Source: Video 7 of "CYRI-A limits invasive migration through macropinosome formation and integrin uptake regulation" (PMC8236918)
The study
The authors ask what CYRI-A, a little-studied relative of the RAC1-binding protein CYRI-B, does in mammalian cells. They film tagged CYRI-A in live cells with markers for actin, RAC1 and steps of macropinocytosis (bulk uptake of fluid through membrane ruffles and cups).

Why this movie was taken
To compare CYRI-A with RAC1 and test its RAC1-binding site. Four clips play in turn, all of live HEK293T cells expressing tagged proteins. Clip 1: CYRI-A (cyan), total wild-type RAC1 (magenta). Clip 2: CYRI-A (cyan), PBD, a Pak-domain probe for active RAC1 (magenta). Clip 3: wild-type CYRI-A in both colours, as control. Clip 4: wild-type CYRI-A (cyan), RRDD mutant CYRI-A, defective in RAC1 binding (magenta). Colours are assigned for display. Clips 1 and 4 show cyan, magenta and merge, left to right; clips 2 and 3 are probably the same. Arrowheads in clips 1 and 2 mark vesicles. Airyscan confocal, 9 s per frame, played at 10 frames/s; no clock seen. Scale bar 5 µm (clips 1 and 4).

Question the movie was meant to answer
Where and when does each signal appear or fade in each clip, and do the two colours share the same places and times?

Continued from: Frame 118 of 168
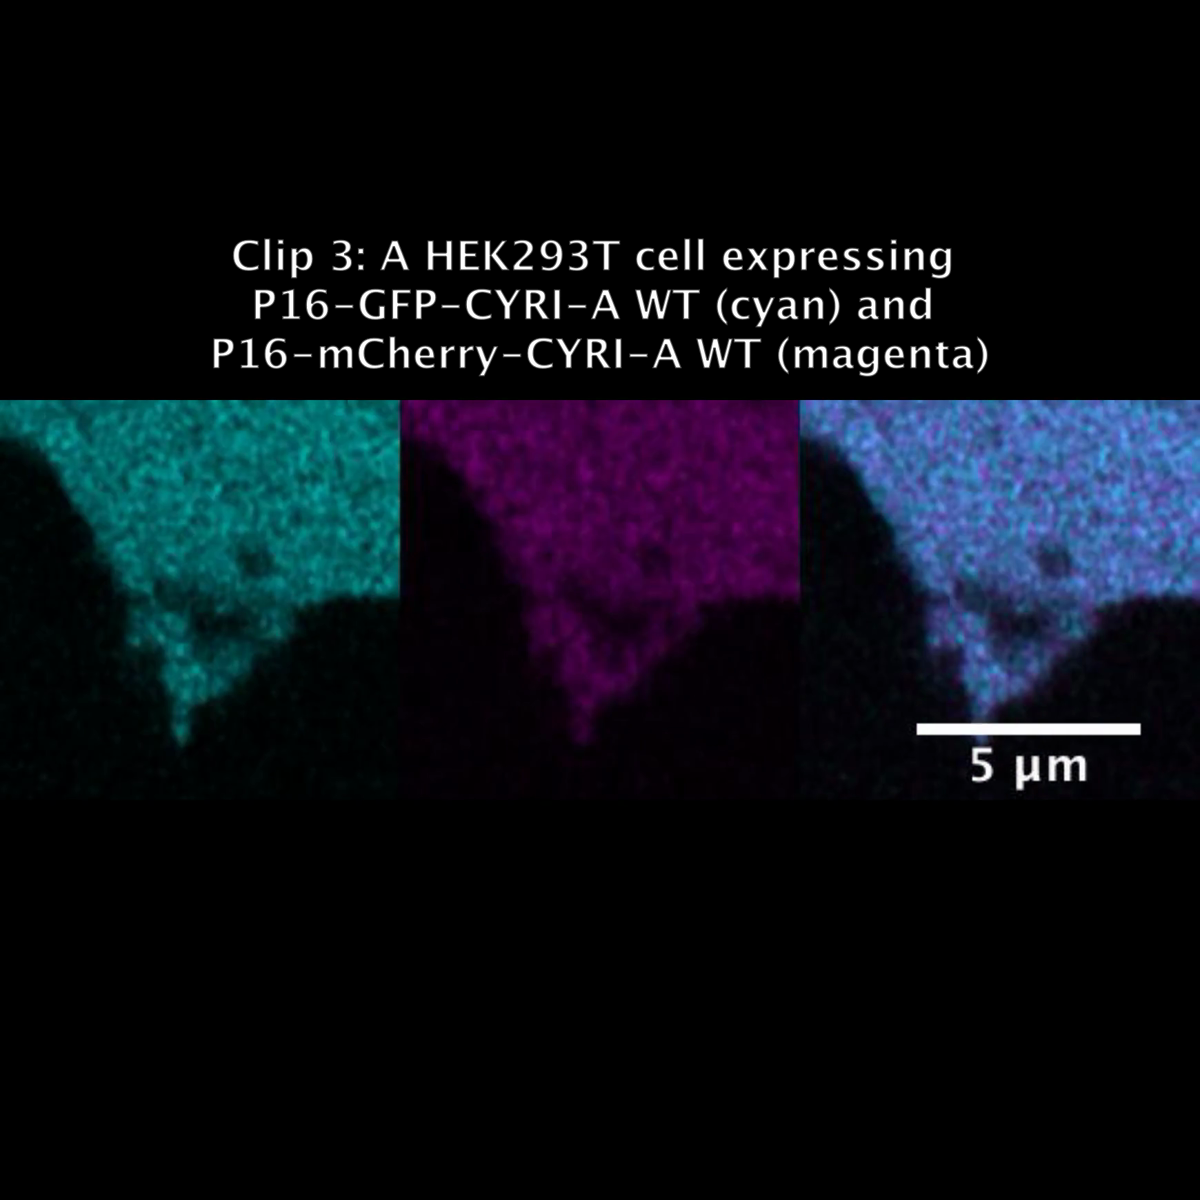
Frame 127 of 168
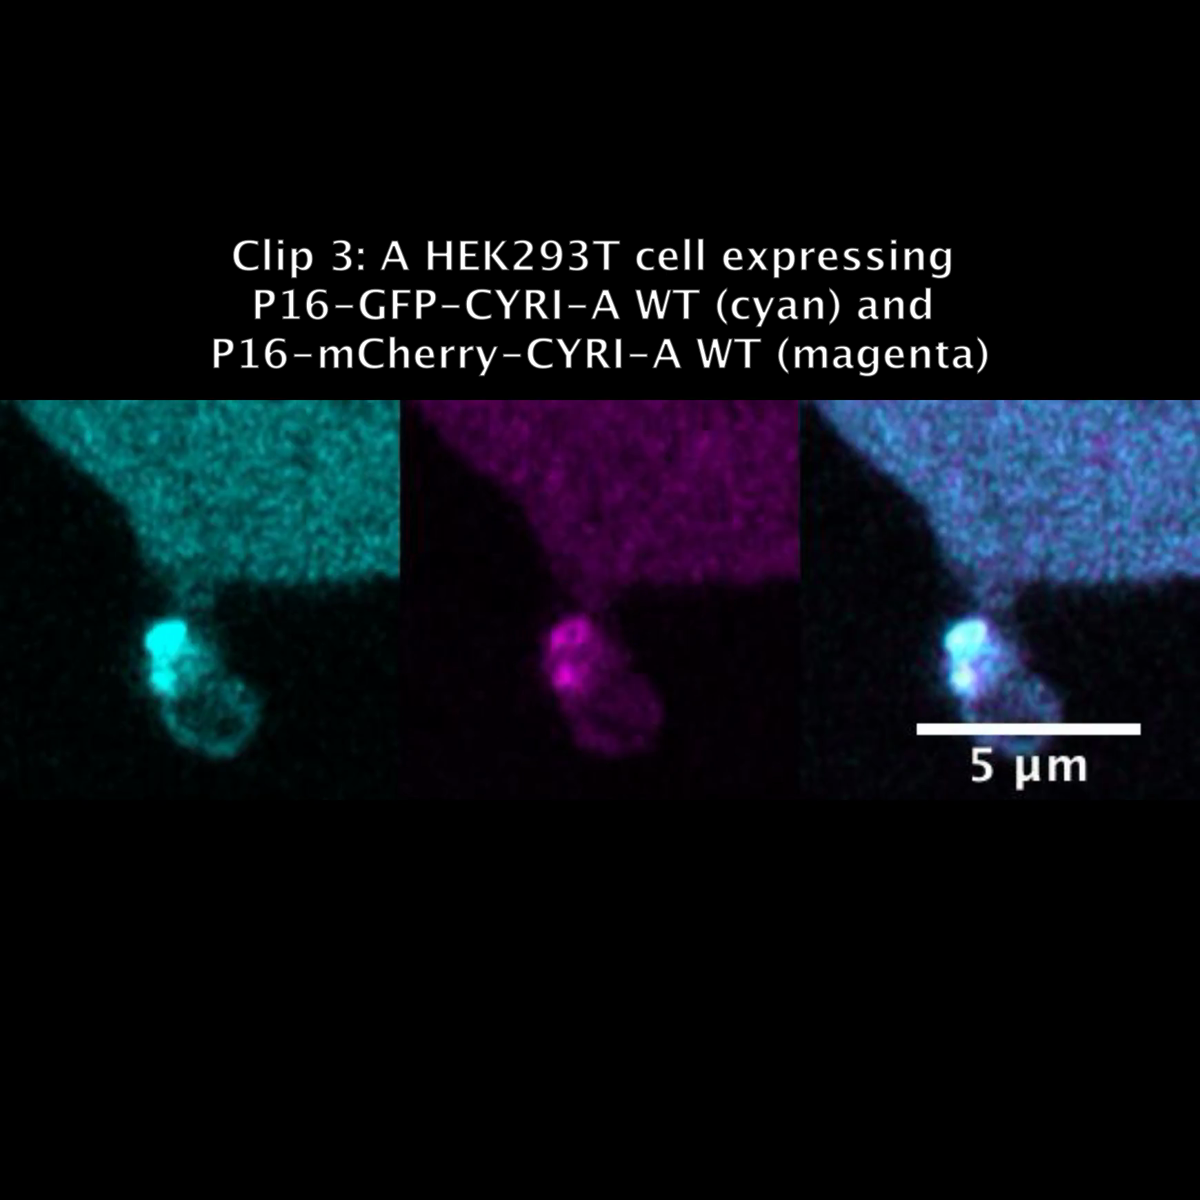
The cell abandons one pocket and loads CYRI-A onto another, and both copies again rise on the same membrane in the same intervals. The pocket I called the next uptake attempt narrows by 90 s and is lost by 108 s without enrichment, so it probably collapsed or reopened. Instead a ring about 1.5 µm across forms farther out in the ruffle. Both copies outline it by 108 s, strengthen at 117 s and are intense by 144 s, so loading takes over 30 s, slower than on this cell's first macropinosome.

The ring narrows at 126 s and becomes two compact, bright bodies by 144 s. The upper one keeps a small lumen in the dimmer mCherry channel, so the solid GFP signal is probably saturated. Shrinkage may concentrate CYRI-A, but its steady rise before that favours recruitment. A larger, weakly marked ring now adjoins them, probably an earlier-stage cup. The older vacuole stays free of CYRI-A until it leaves view.

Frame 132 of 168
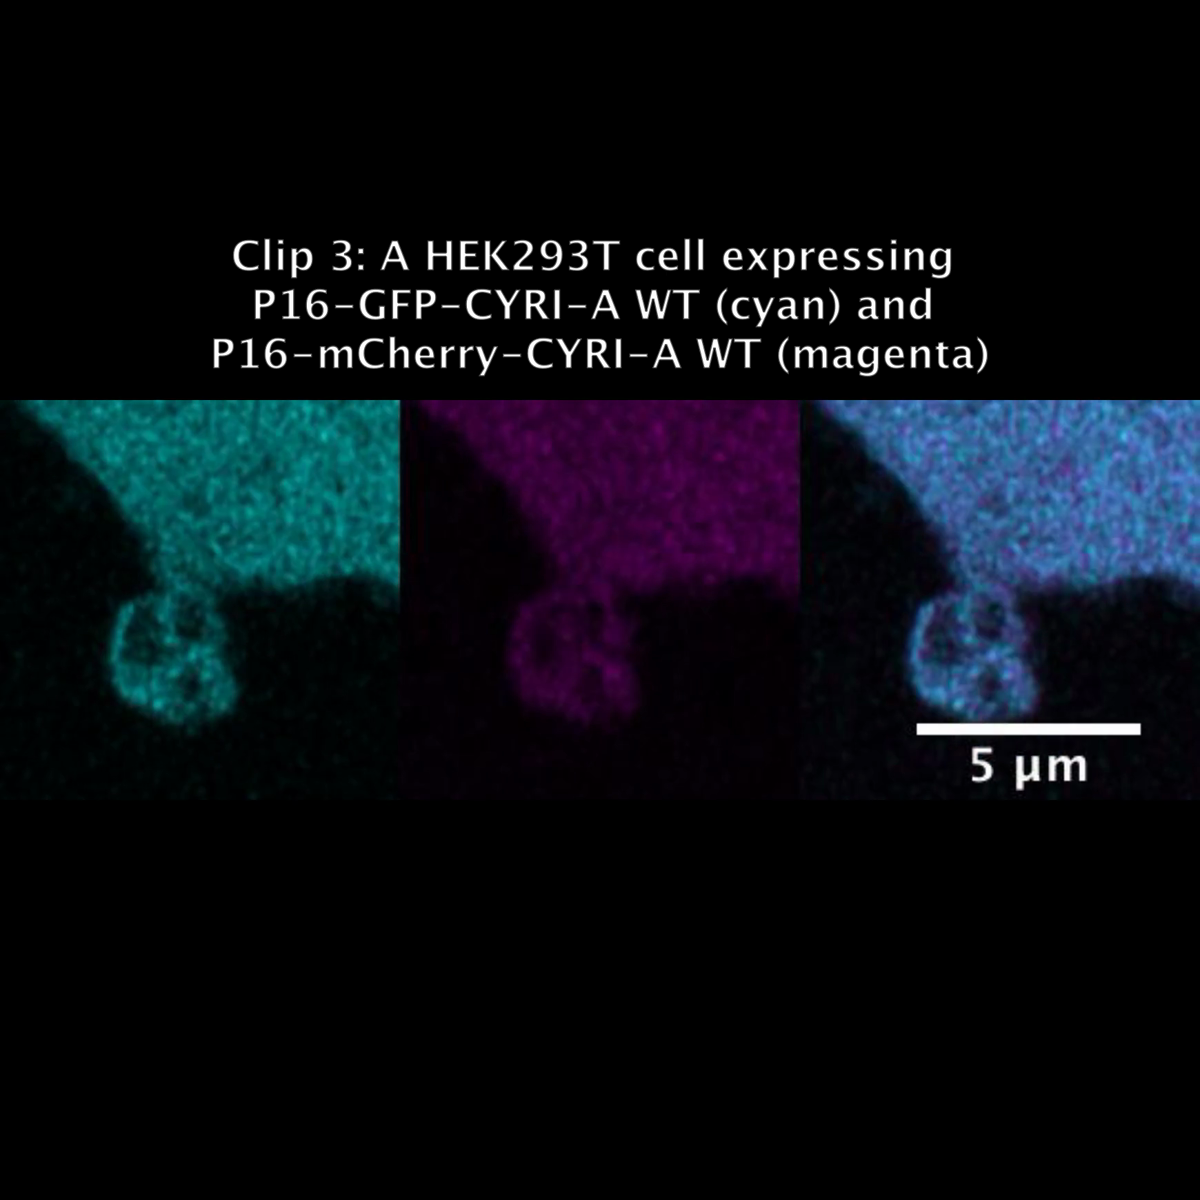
The cell releases CYRI-A from the two compact macropinosomes, and both copies leave together, as on this cell's first one. The bodies draw together toward the cell body and stay bright through 162 s. Both signals then drop sharply by 171 s and reach roughly cytosolic level by 180 s, so release takes about 10–20 s after a bright phase of about 40–50 s. A small dark lumen lies near the same place by 189 s. It may be one of these vesicles, rounded up without CYRI-A, though none is visible there at 180 s and the link is uncertain.

The adjoining ring I called an early cup loses its lumen by 153 s without enrichment, so it probably collapsed or left focus. A new thin ruffle instead arcs out around a wide space at 162 s, and by 189 s it has contracted into a rounded, several-chambered structure. Both copies mark its walls only weakly, so its chambers are probably open or at an early stage.

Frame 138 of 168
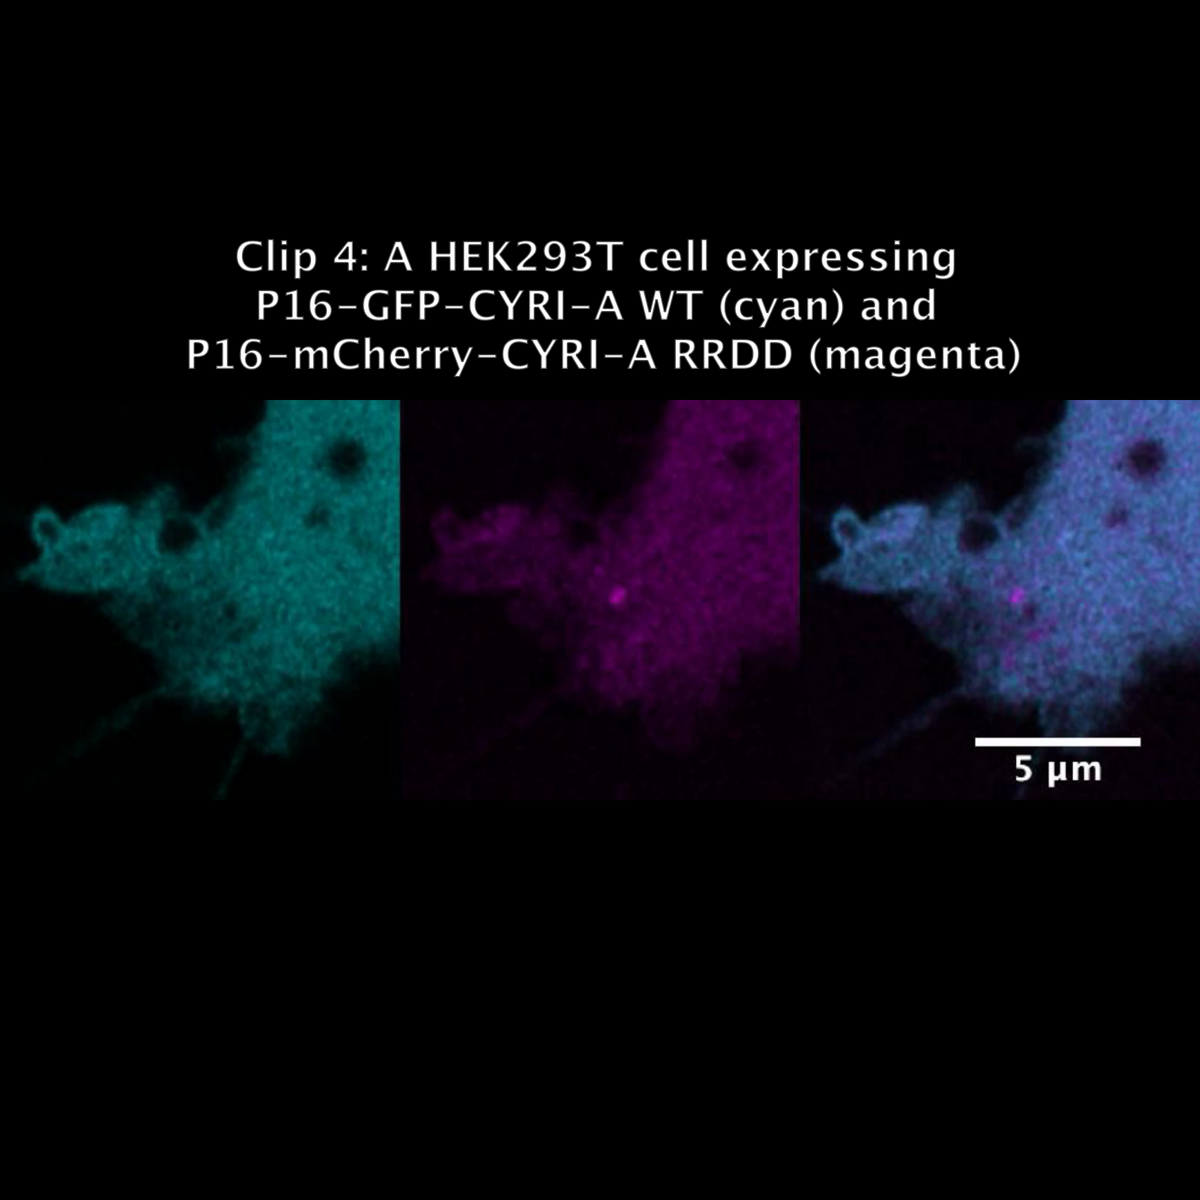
This is a fourth HEK293T cell, where wild-type CYRI-A and the RRDD mutant share one cytoplasm and meet the same ruffles and vesicles. RRDD most likely denotes R159D/R160D, which swaps two arginines in the RAC1-binding surface for aspartates and reduces RAC1 binding; the same arginine pair lies at the interface between paired CYRI molecules, and the mutant pairs less well too [PMC7955166]. If RAC1 binding drives recruitment, only the wild type should load onto macropinosomes.

Both proteins are still mainly cytosolic, so the mutant is expressed and reaches the protrusion. Wild-type CYRI-A outlines a small loop at the protrusion's tip and faintly edges a round vacuole at its base. RRDD shows the loop weakly and gives no clear vacuole rim, but the mCherry copy was also dimmer in the control, so this is not yet a binding difference. Two vacuoles deeper in the cell carry neither protein, like the older CYRI-A-free ones before.

RRDD alone marks a bright spot and a few fainter ones inside the cell. These may be mutant aggregates or lysosomes, where mCherry generally survives better than GFP, so they need not reflect macropinocytic recruitment.

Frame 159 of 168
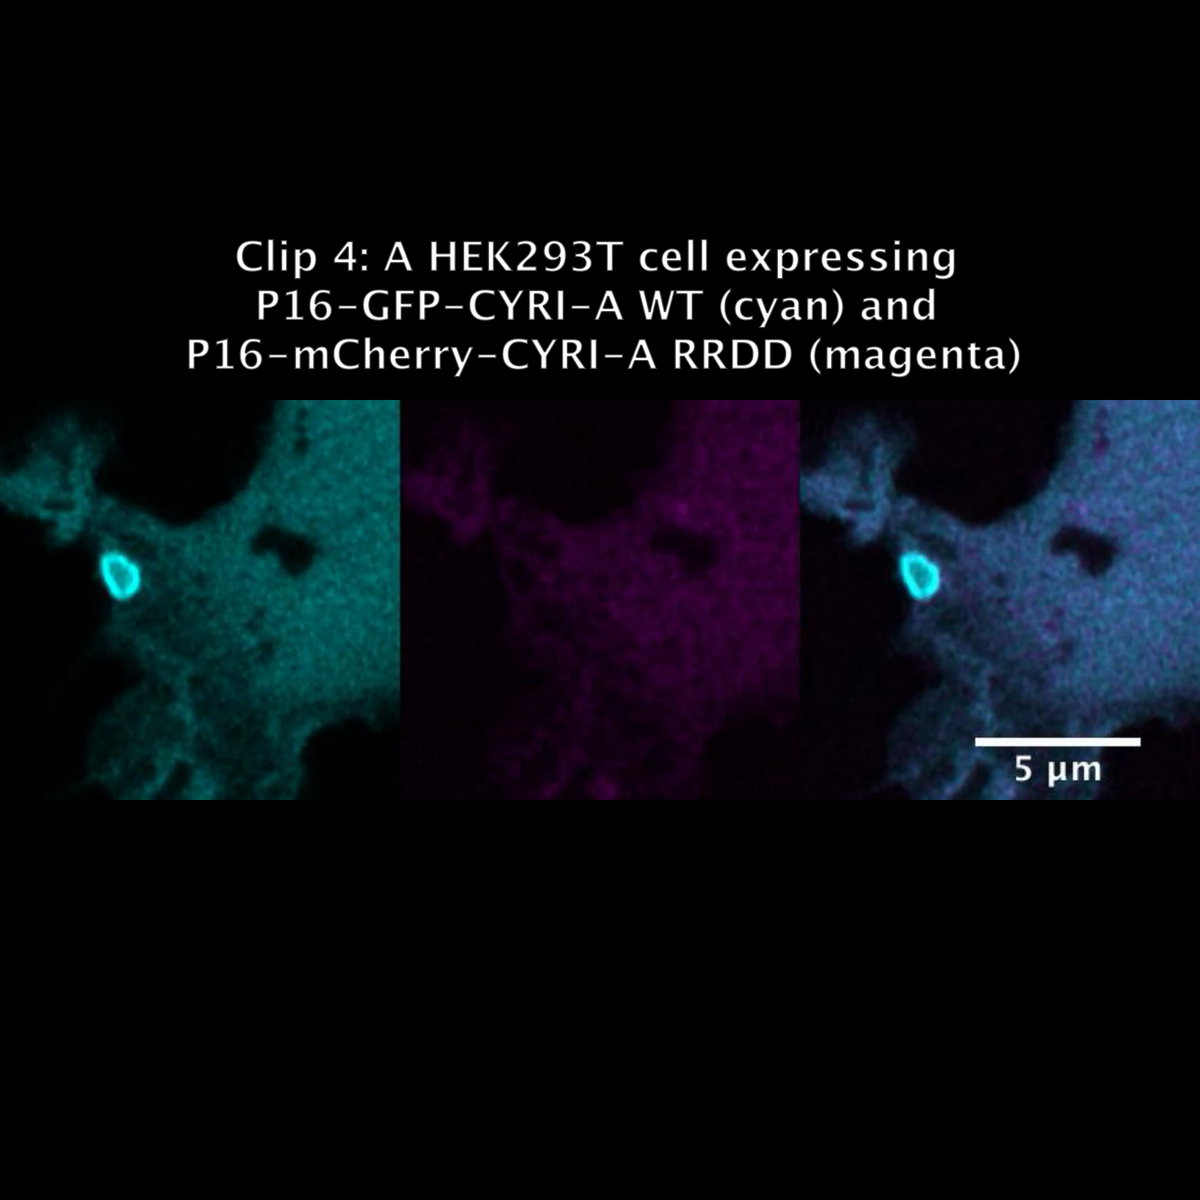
The cell loads wild-type CYRI-A onto two macropinosomes, one of them twice, while RRDD stays cytosolic each time, as expected if strong recruitment needs RAC1 binding. The round vacuole at the base of the protrusion swells into an oval about 2.5 µm long by 27 s after the previous view, and wild-type CYRI-A rings it within that one interval. It stays strong to 45 s and is at background by 63 s while the lumen remains, so this is release rather than focus loss. CYRI-A then returns to the same compartment at 72 s, is about as strong as before at 81–90 s, and is gone again at 99 s. Recruitment is therefore reversible and can be repeated on one macropinosome, perhaps through a second burst of RAC1 activity or exchange with nearby membrane: a small loop pressed against it dents its wall from 54 s. Afterwards the vacuole becomes lobed without CYRI-A.

In the protrusion, a ring among folded membranes carries weak wild-type signal at 126 s and a clear rim at 153 s, dips at 162 s, and is intense by 189 s as it becomes compact, so its loading also fluctuates. RRDD never rises there, although it fills the same folds, including a forked ruffle at 153 s. The mCherry wild type marked rims at about three times cytosol in the control, so dimness is an unlikely explanation, though misfolding or weaker pairing of the mutant is not excluded.

The RRDD spots fade without joining a rim, so they are not macropinosome recruitment.

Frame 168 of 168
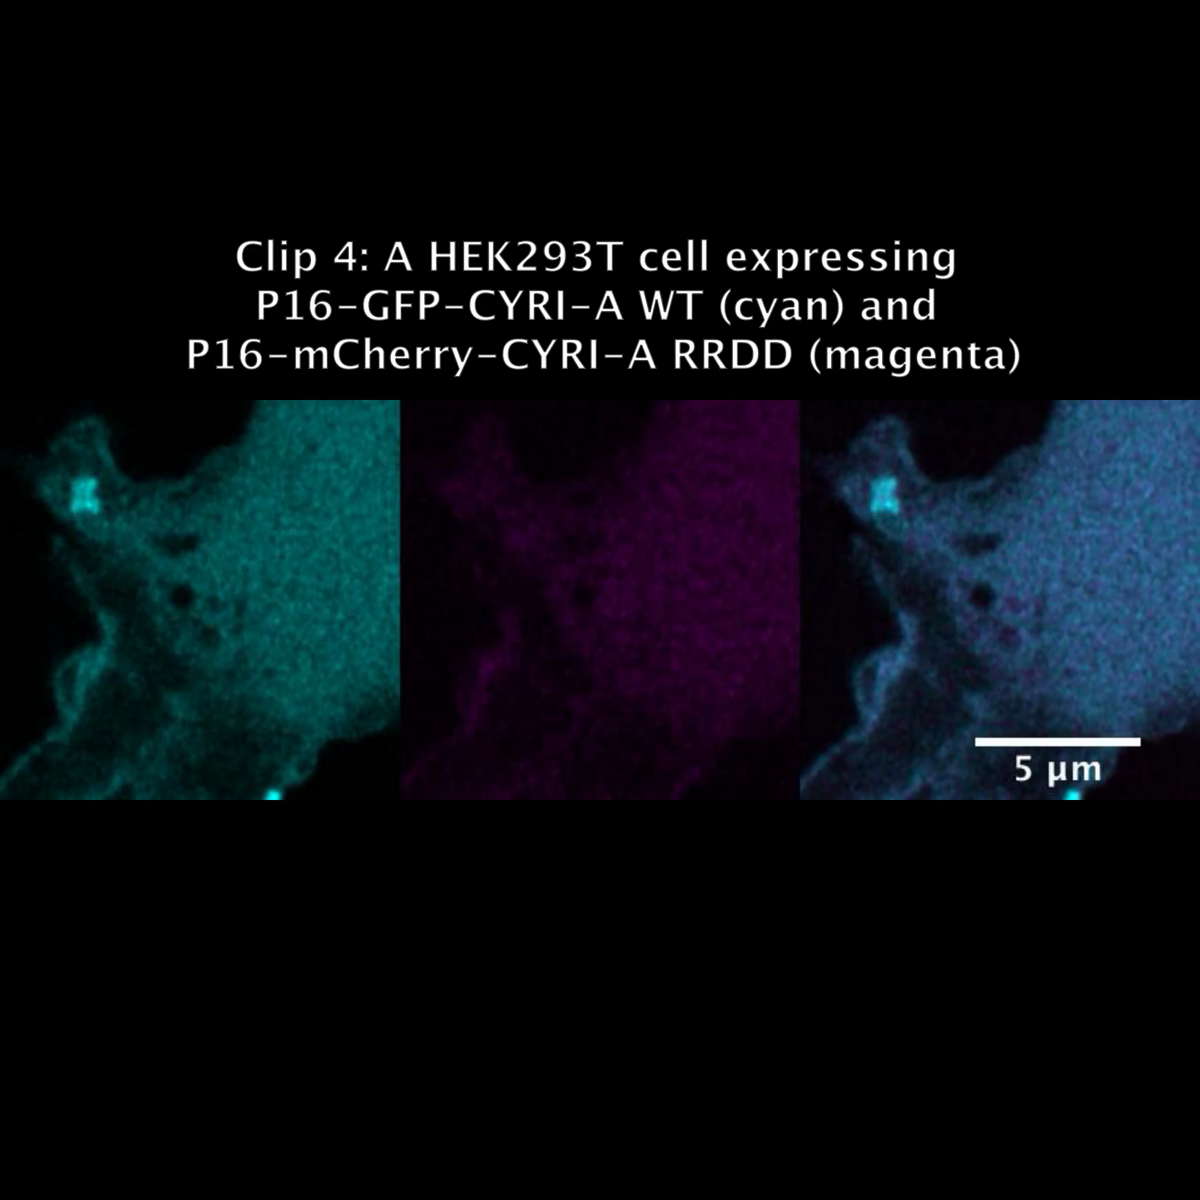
The cell now releases wild-type CYRI-A from the second macropinosome and starts loading it elsewhere, and RRDD takes part in neither step. The wild-type rim, still intense at 198 s, has dimmed by 207 s, is only a trace at 225 s and is gone by 234 s. The vesicle meanwhile moves inward and rounds into a smaller sphere. Its lumen stays sharp through 270 s, so CYRI-A left the membrane rather than the vesicle leaving focus. This fits loss of an active-RAC1 anchor, though RAC1 is not labelled here.

In the ruffle, wild-type CYRI-A jumps within one 9 s interval onto a compact, lobed structure at 270 s, probably a nascent macropinosome, and a second bright spot lies at the edge of the field from 252 s. RRDD rises on neither, yet weakly fills the edge folds as the wild type does. The mutant therefore reaches the ruffles but misses the strong recruitment step, now on a third compartment. This supports a need for RAC1 binding, without showing that it is sufficient or that the mutant's weaker pairing plays no part.

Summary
HEK293T cells ruffle and fold membrane into fluid-filled macropinosomes, with strong CYRI-A binding late, briefly and sometimes more than once. In clip 1 (0–441 s), total RAC1 lines the plasma membrane and each new pocket. Several pockets then load CYRI-A, thin in RAC1 and release CYRI-A: the first loads from 81 s, peaks near 99 s and is cleared by about 126 s, and others peak near 171–180 and 234 s or, on the edge rings, between about 360 and 414 s. Where traced, RAC1 starts to fall first and CYRI-A follows about 5–20 s later, often leaving a RAC1 rim. In clip 2 (times from its first view), PBD and low-level CYRI-A share the forming folds from about 54 s. After a dip in PBD both surge, highest at about 279–315 s; PBD is half faded by about 342 s, CYRI-A about 20 s later, and CYRI-A is gone by 387 s. In clip 3, two wild-type copies rise and fall together (18–63 s, then 108–180 s). In clip 4, wild-type CYRI-A loads three compartments, the first of them twice (27–54 and 72–90 s), while RRDD stays cytosolic. A likely model is that active RAC1 recruits CYRI-A, which helps end RAC1 signalling as the vesicle matures, but cause was not tested.

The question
Mostly clear for place and order, only partial for mechanism. CYRI-A and total RAC1 share macropinosome rims briefly: RAC1 is there first, CYRI-A joins later, RAC1 begins to drop, then CYRI-A leaves (frames 5–15, 16–24, 24–30, 39–50). On one well-followed pocket, active RAC1 and weak CYRI-A appear together; strong CYRI-A comes with a second rise in PBD, and PBD fades first (frames 67–99). The control copies coincide in place and time within 9 s (frames 113–118, 123–131). RRDD shares the cytosol and ruffles but not the strong rims (frames 141–148, 155–168). This supports a need for RAC1 binding, from one cell per clip; the RRDD arginines also help CYRI molecules pair [PMC7955166], so weaker pairing could contribute.

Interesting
1. Strong CYRI-A waits although RAC1 already lines a pocket, then starts loading within 9 s, and touching compartments keep separate clocks (clip 1). Closure or a phosphoinositide change may add a second cue. In the authors' Video 8, the PIP3 probe GRP1 was well below plasma-membrane level on a rim bright in CYRI-A, so the cue may be a later lipid. Moderately sure of the delay, unsure of the cue. Test with PIP3 and PI(3,4)P2 probes, PI3K inhibition and a fluid dye reporting sealing.

2. CYRI-A leaves one macropinosome and returns to it 9–18 s later (clip 4, 63–90 s). A second pulse of RAC1 activity, as PBD shows on the clip 2 pocket, or exchange with nearby membrane could explain it. Sure of the event, unsure of the cause. Test with PBD and CYRI-A together on such vesicles, in fast volumes.

3. A macropinosome seems to fuse with an older neighbour as its CYRI-A leaves (clip 1, 189–207 s), and faint CYRI-A briefly outlines both halves. Loss of RAC1-driven actin could permit docking and fusion. Low certainty: one event, one optical section. Test with fast volumes, actin and RAB5 markers, distinguishable lumenal dyes and CYRI-A depletion.

4. Thin CYRI-A strands leave vesicles before or during release (faint in clip 1, 198 s; clearer in clip 2, growing from a spike over 279–333 s). CYRI-B also marks tubules joined to vesicles [PMC11219039], so these are probably tubules retrieving membrane or receptors. Moderate certainty for clip 2, low for clip 1. Test with faster imaging, a membrane dye, sorting-nexin markers and labelled surface receptors.

